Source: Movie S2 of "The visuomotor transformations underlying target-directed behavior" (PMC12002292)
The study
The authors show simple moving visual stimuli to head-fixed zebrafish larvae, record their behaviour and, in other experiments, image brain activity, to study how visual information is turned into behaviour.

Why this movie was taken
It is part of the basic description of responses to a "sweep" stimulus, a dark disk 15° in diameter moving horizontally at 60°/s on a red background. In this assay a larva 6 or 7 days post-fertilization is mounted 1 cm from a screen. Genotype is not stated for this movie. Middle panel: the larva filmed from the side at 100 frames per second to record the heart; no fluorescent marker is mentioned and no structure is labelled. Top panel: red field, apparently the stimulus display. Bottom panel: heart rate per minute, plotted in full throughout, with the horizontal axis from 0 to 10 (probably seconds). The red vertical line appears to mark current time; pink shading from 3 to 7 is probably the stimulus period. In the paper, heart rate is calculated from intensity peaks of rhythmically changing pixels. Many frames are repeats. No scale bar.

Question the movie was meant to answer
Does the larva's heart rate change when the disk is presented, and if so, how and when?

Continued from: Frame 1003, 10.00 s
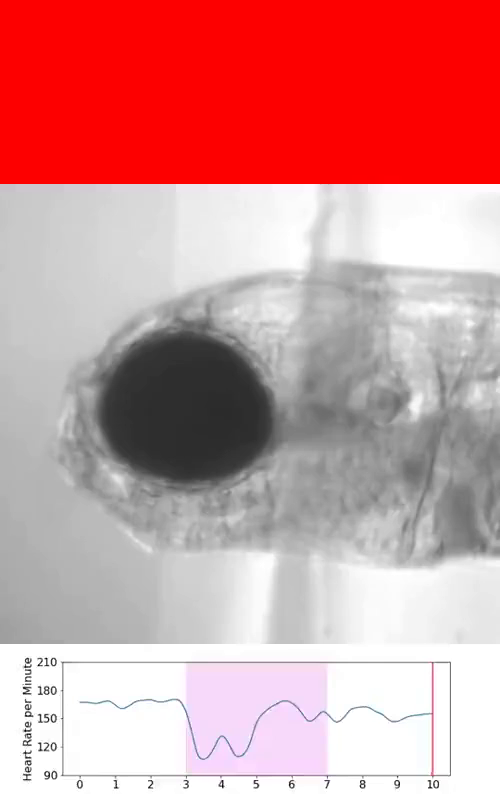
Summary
The larva's pacemaker sets a resting rate that visual input can apparently override, most likely through retina, brain and vagus nerve. With no disk shown, the heart beats about every 0.36 s, or 168 per minute. The disk appears at 2.99 s, in step with a normally timed beat. The next beat, due near 3.35 s, is held back to 3.59 s; after a shorter interval to 4.03 s, the heart pauses again until 4.61 s. Intervals then shorten to 0.42 and 0.38 s and reach 0.36 s by about 5.8 s, while the disk is still moving. Afterwards they wander between about 0.36 and 0.42 s, ending near 155 per minute. No struggle is visible; the eye's outline narrows by only about 1% from 3.6 s, perhaps a slight rotation.

The beating tissue lies in the ventral pocket, on both sides of a thin oblique line that is probably the cleithrum. Each beat has two movements about 0.1 s apart, probably atrium then ventricle, and both persist in every beat. The slowing therefore looks like a slowed pacemaker rather than blocked conduction. A fast vagal brake fits the speed but was not tested.

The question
Yes, in this trial: the heart slows when the disk appears, mainly as two long intervals of about 0.60 and 0.58 s, equal to roughly 100 per minute, or 40% below baseline. The authors' trace shows the same events as troughs of about 107 and 110. The first overdue beat puts the earliest visible effect within about 0.35 s of disk onset. The slowing is transient, largely lifted by 5.4 s.

The movie answers clearly that the rate changes and when, but only partly how. The trace starts to fall before 3 s although the beats at 2.64 and 2.99 s are on time, so that downturn comes from interval estimation or smoothing. One trial cannot prove causation, but a commentary on this study reports a consistent heart-rate drop during the sweep, together with immobility [PMC12088435].

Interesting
1. The slowing is two single pauses with a shorter interval between them, not a sustained low rate. Vagal bursts or a pressure reflex to the first pause could cause this; a mistimed beat is unlikely, because the heart can be seen to stay nearly still in both pauses. The cause remains unsure. Beat times over many trials, with vagal motor neuron recording, would help; atropine would test whether the pauses need muscarinic signalling.

2. The heart is recovering before the disk reverses at 4.99 s, and the return pass brings only one mildly long interval, about 0.41 s ending at 6.53 s. The visual-to-cardiac pathway may adapt, or may favour certain positions or directions. In another larva of this study, filmed from above, swim bouts stop during the same out-and-back sweep and do not resume for several seconds after it ends, so the brief cardiac response may be shorter than the immobility. In older larvae, about 20 days, a light going off first slowed the heart and lost its effect after one or two trials [PMC5605521]. Varying the disk's start, direction and repeat interval while imaging tectum and hindbrain would separate these.

3. The rate dips to about 147 three times, near 6.5, 7.3 and 8.9 s, and stays below baseline after the disk vanishes. This could be lingering vagal tone, settling pressure reflexes or spontaneous drift; confidence is low. Longer recordings, blank trials and separate cholinergic and beta-adrenergic blockers would test it.

